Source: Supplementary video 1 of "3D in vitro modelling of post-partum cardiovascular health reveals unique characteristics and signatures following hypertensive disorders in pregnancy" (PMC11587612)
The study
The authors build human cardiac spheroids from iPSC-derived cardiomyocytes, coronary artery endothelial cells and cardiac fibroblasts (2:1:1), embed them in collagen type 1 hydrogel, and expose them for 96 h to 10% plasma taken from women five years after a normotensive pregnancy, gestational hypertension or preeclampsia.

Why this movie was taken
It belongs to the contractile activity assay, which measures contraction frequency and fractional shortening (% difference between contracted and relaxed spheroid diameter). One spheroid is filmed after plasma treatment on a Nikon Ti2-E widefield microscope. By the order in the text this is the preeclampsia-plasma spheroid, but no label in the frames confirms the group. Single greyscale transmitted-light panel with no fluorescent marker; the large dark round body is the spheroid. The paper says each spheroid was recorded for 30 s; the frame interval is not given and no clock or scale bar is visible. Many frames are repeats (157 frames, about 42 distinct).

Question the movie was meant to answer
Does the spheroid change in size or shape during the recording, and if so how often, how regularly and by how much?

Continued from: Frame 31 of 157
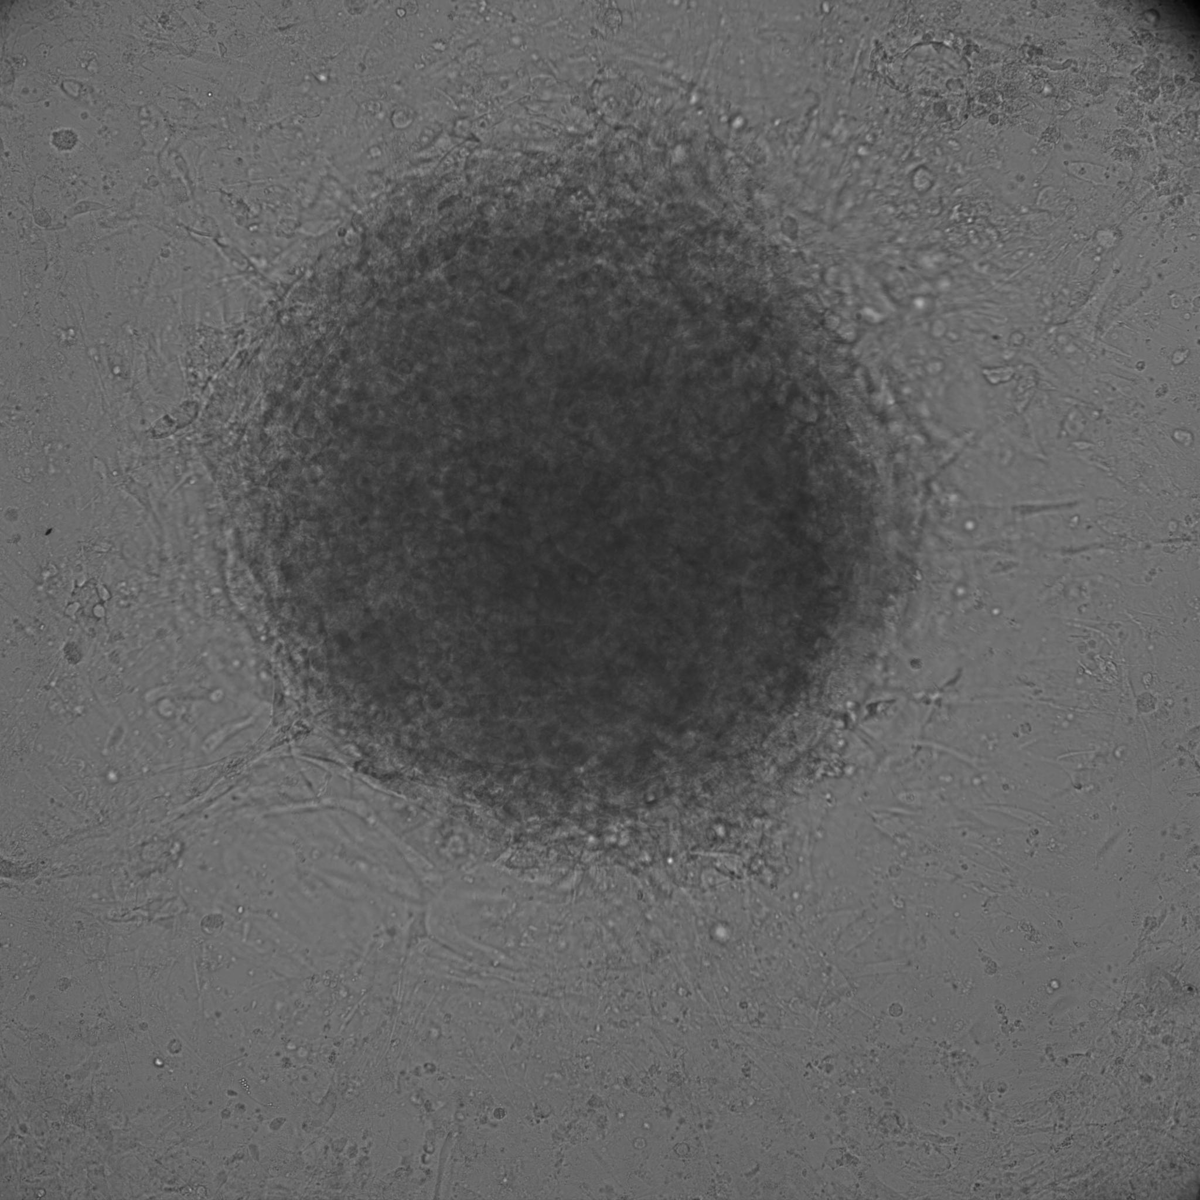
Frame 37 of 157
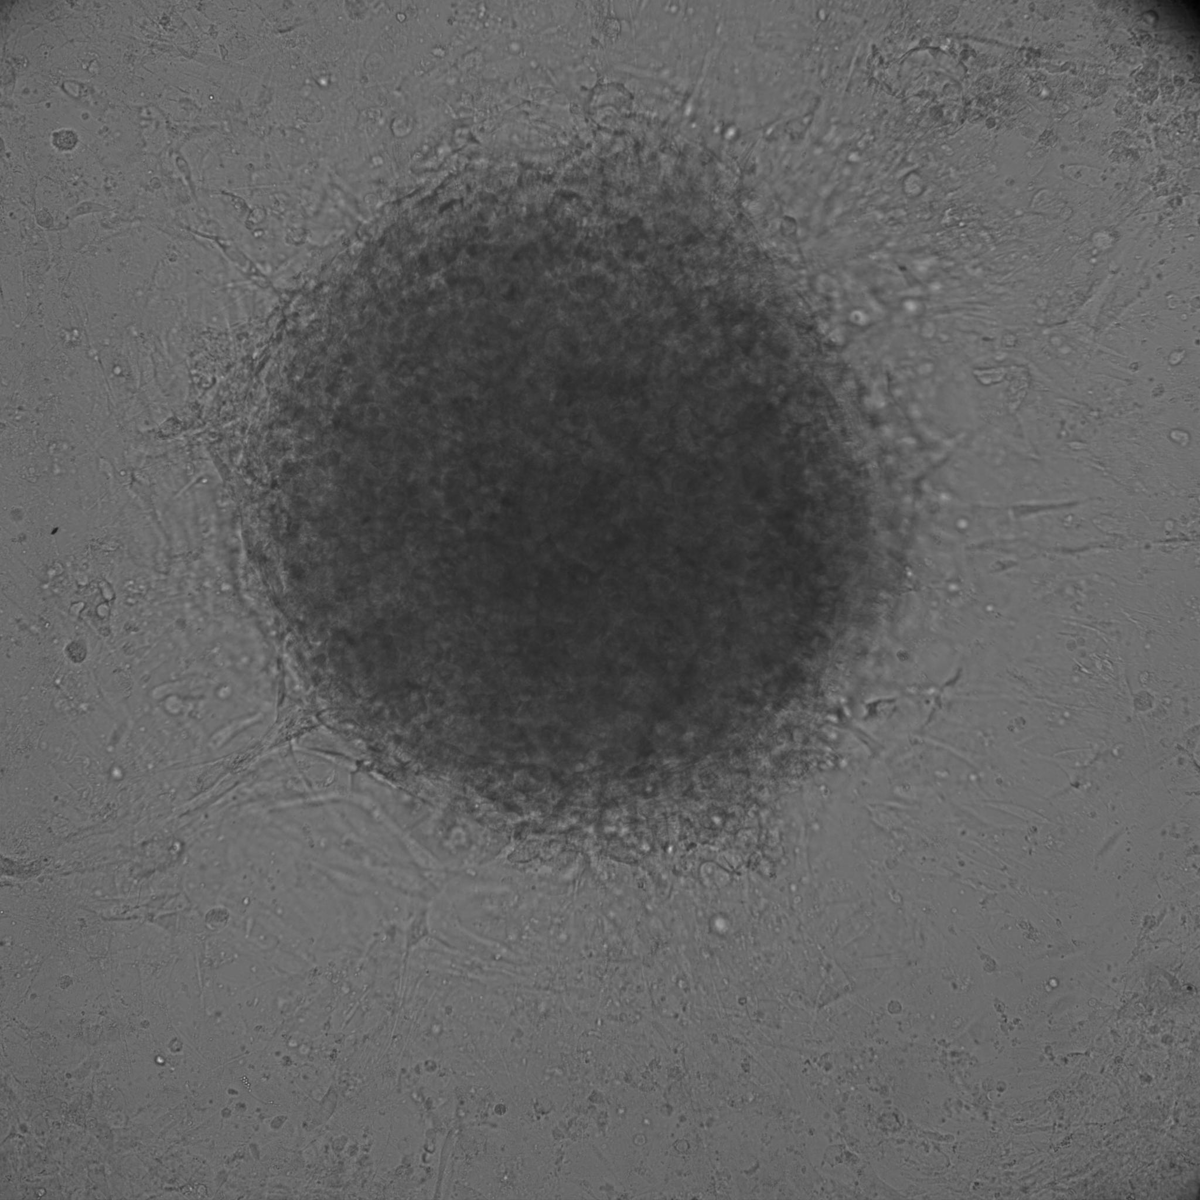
The cardiomyocytes rest through frame 36, then fire together for a fifth contraction, and by frame 37 the spheroid is already near peak shortening. The rest begins with the last part of the previous recoil: the rim moves outward by about a seventh of a full twitch after frame 31, most of it in one frame, so frame 31 was not yet fully relaxed. In frame 37 the rim is drawn in on all sides, and bodies in the collagen have moved toward the spheroid. Many rim cells are fairly sharp, although blur along one side suggests that the camera still caught the end of its inward movement there.

Unlike earlier beats, no heavily smeared frame comes first, so the fast phase fell almost entirely within this exposure or the gap before it. Calcium-triggered shortening therefore seems to take no more than about one frame.

Contractions now first appear at frames 5, 13, 22, 29 and 37. Allowing for how far each had progressed when caught, the intervals are about 8.4, 8.8, 6.9 and 7.7 frames. This fits one pacemaker-like rhythm with modest beat-to-beat variation; the fourth beat was early, and the fifth follows at a more usual spacing.

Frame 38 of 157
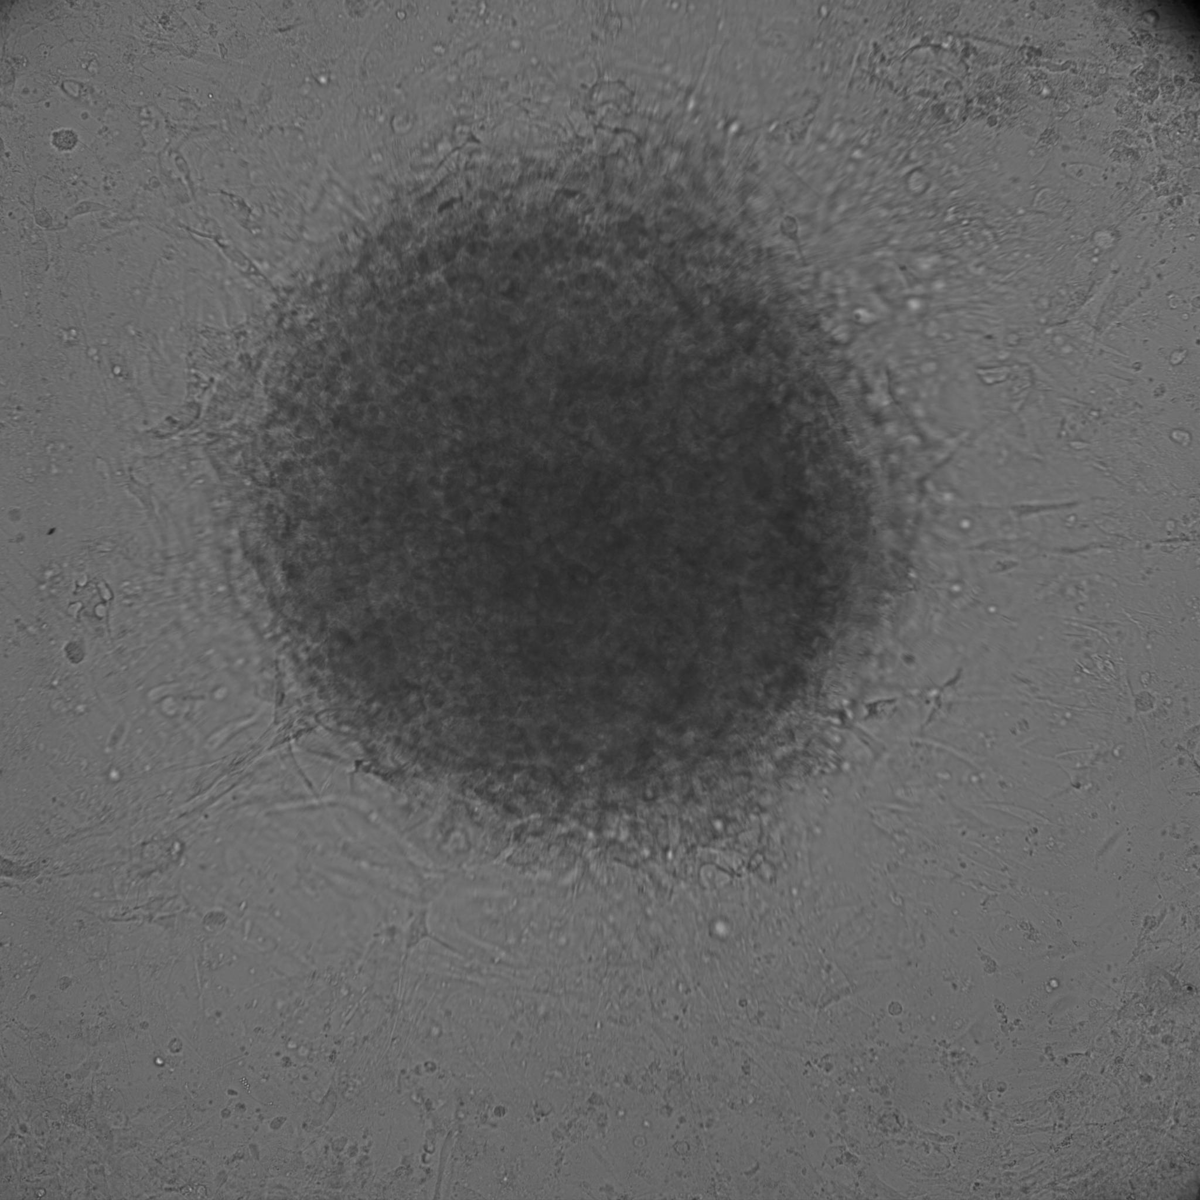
The cardiomyocytes are relaxing from the fifth beat, and the spheroid is caught mid-re-expansion. Rim cells that were fairly sharp in frame 37 now smear radially around much of the edge, while bodies in the collagen on several sides have moved away from the spheroid. That outward direction rules out continued shortening and supports frame 37 as a near-peak contracted reference.

The core texture barely shifts, and outward displacement is larger beside the rim than farther away, again fitting tissue lengthening around a nearly fixed centre and coupled to an elastic matrix. Falling calcium and cross-bridge detachment probably release the stored strain.

Relaxation is visible one frame after near-peak shortening, as in the second and third beats, so nothing suggests that relaxation is slowing from beat to beat, within the coarse sampling. The whole rim appears to recoil together, without an obvious patch left contracted. The smear makes this frame unsuitable for measuring either diameter.

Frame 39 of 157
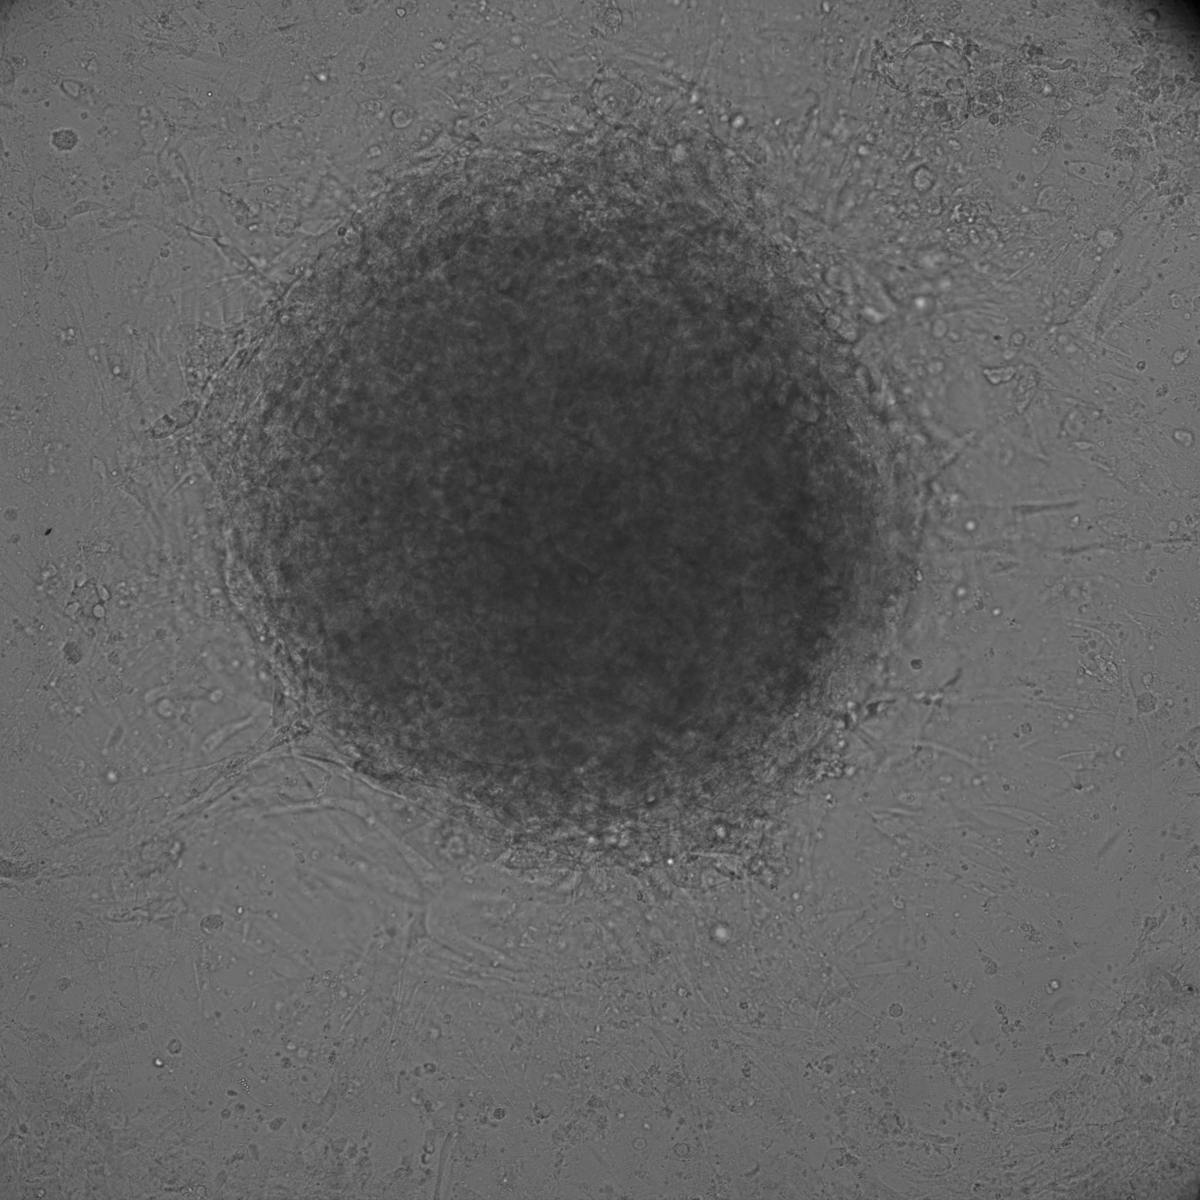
The cardiomyocytes have largely finished relaxing, and the spheroid is back in its expanded state, nearly completing the fifth visible twitch. Rim cells that were smeared in frame 38 are now individually sharp around the edge and lie clearly farther out. Bodies in the collagen on opposite sides have moved away from the spheroid too, so the matrix is recoiling with the tissue rather than the whole sample drifting. Calcium has probably fallen enough to release most cross-bridges, and no sizeable patch of rim stays contracted.

The sequence of near-peak, mid-recoil and expanded states in frames 37 to 39 matches the second and third beats, so relaxation looks consistent from beat to beat within the coarse sampling. A little under a tenth of the inward travel remains, spread around the rim, as after earlier beats. That points to a slow final recoil of the whole tissue and its matrix rather than to one lagging patch. Frame 39 is a provisional relaxed reference, pending the following rest.

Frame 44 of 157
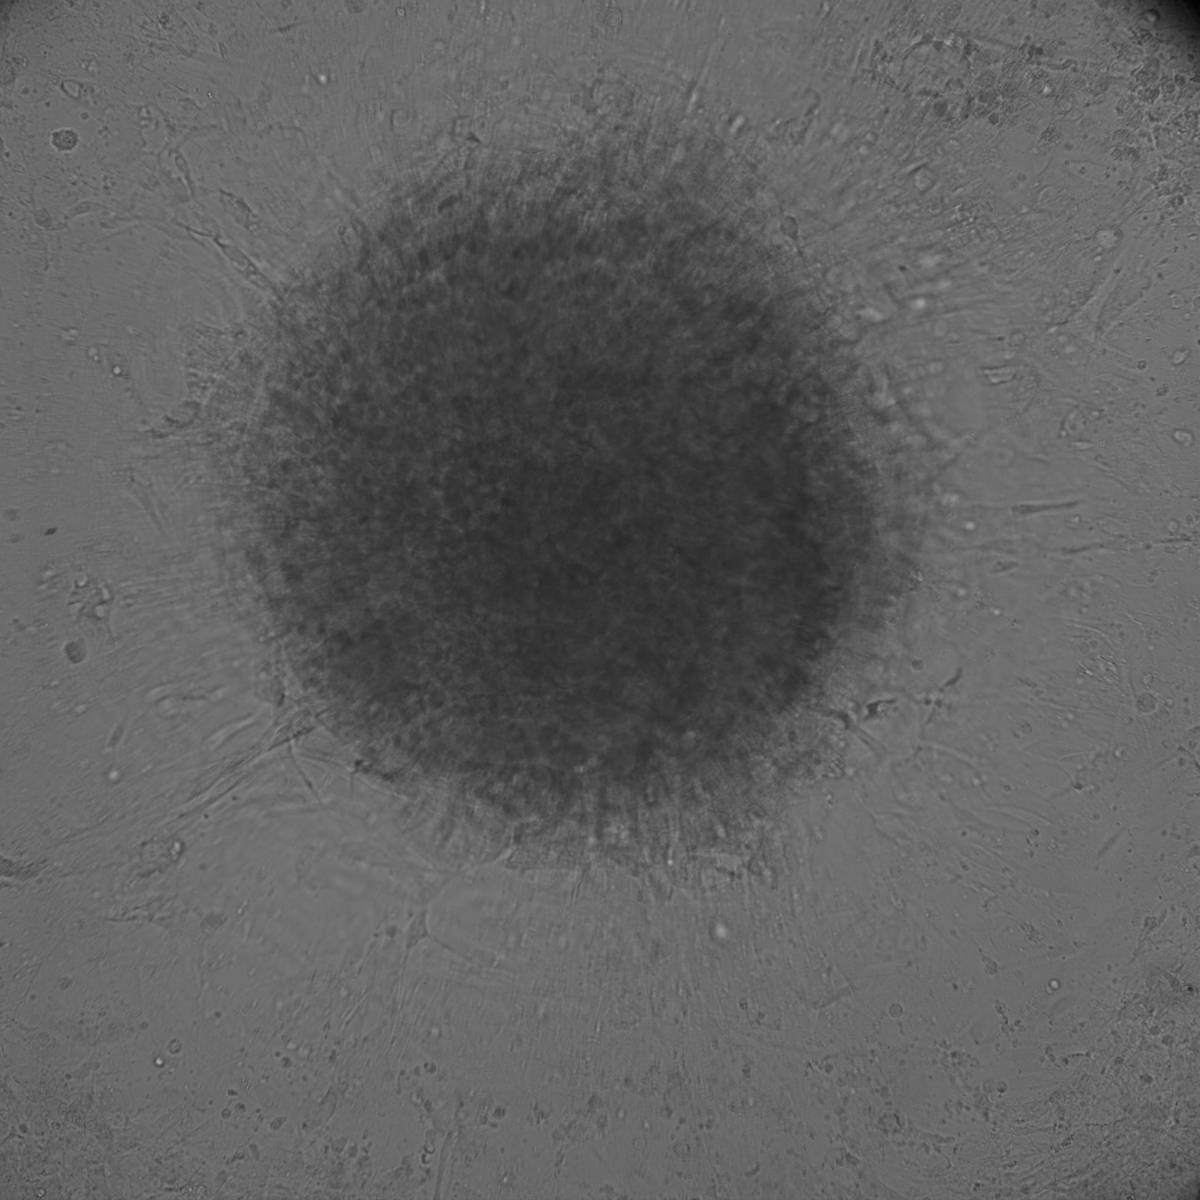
The cardiomyocytes rest through frame 43, then fire together for a sixth contraction in frame 44. During the rest the rim finishes the slow last part of its recoil, a little under a tenth of the twitch's travel, and levels off before the beat. Frame 39 was therefore close to, but not quite, the relaxed state; the frames just before the beat are safer. No local twitch precedes the beat.

In frame 44 rim cells smear radially around the whole edge while central texture stays recognisable. Bodies in the collagen are only beginning to shift toward the spheroid, so the camera caught calcium-triggered shortening early. The movement involves all sides, including the side with the thick bundles of cell processes, whose outer material already shows a small inward shift.

Contractions now first appear at frames 5, 13, 22, 29, 37 and 44. Corrected for how far each had progressed, the last two intervals are about 7.7 and 7.5 frames, against 8.4 and 8.8 for the first two. The rhythm remains roughly regular but has run somewhat faster since the third beat, and the smeared edge hides this beat's strength.

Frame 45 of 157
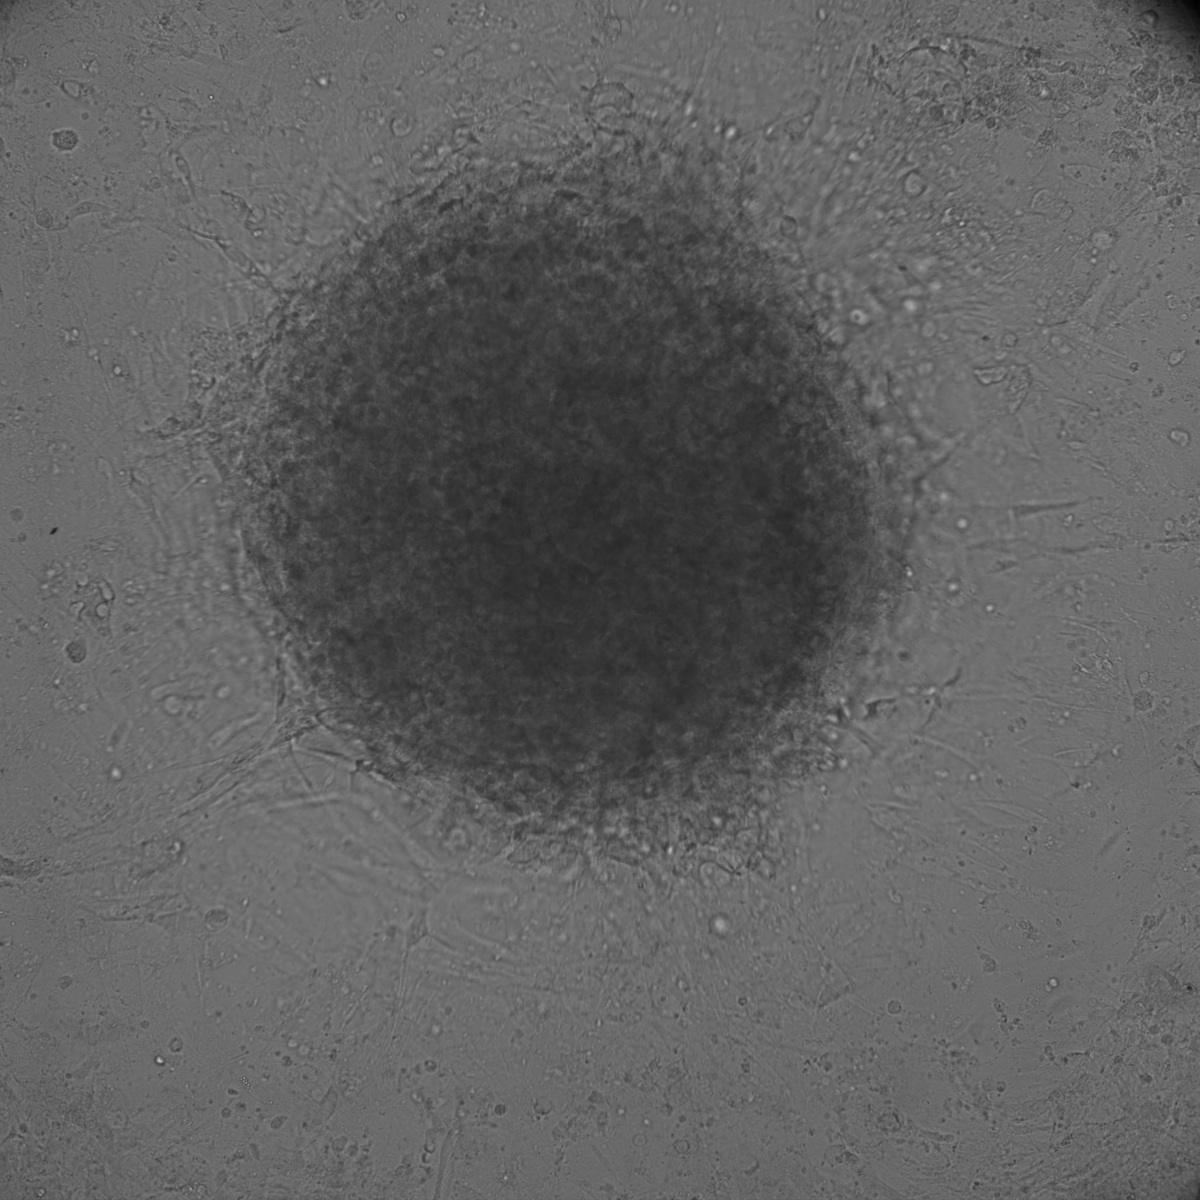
The cardiomyocytes have kept shortening, and the spheroid is now at or near peak contraction in its sixth beat. Rim cells that streaked in frame 44 are mostly sharp, yet bodies in the collagen have moved farther toward the spheroid on all sides, so the tissue has slowed at its turning point rather than returned to rest. Cross-bridge force is probably close to balanced by compressed tissue and stretched matrix.

The inward travel is uneven. Beside the thick bundles of cell processes the rim moves only about two thirds as far as on the opposite side. Other parts of the rim without such bundles move almost as little, so the clearest feature is the extra travel on the opposite side. The bundles may stiffen or anchor the matrix, but softer collagen or more active muscle on the far side would look the same. The core stays in place, so a sideways shift of the whole spheroid does not explain it.

Smear followed one frame later by a sharp contracted state repeats the second and third beats, supporting a consistent twitch course. Frame 45 is a usable contracted reference, to pair with the rest before the beat.

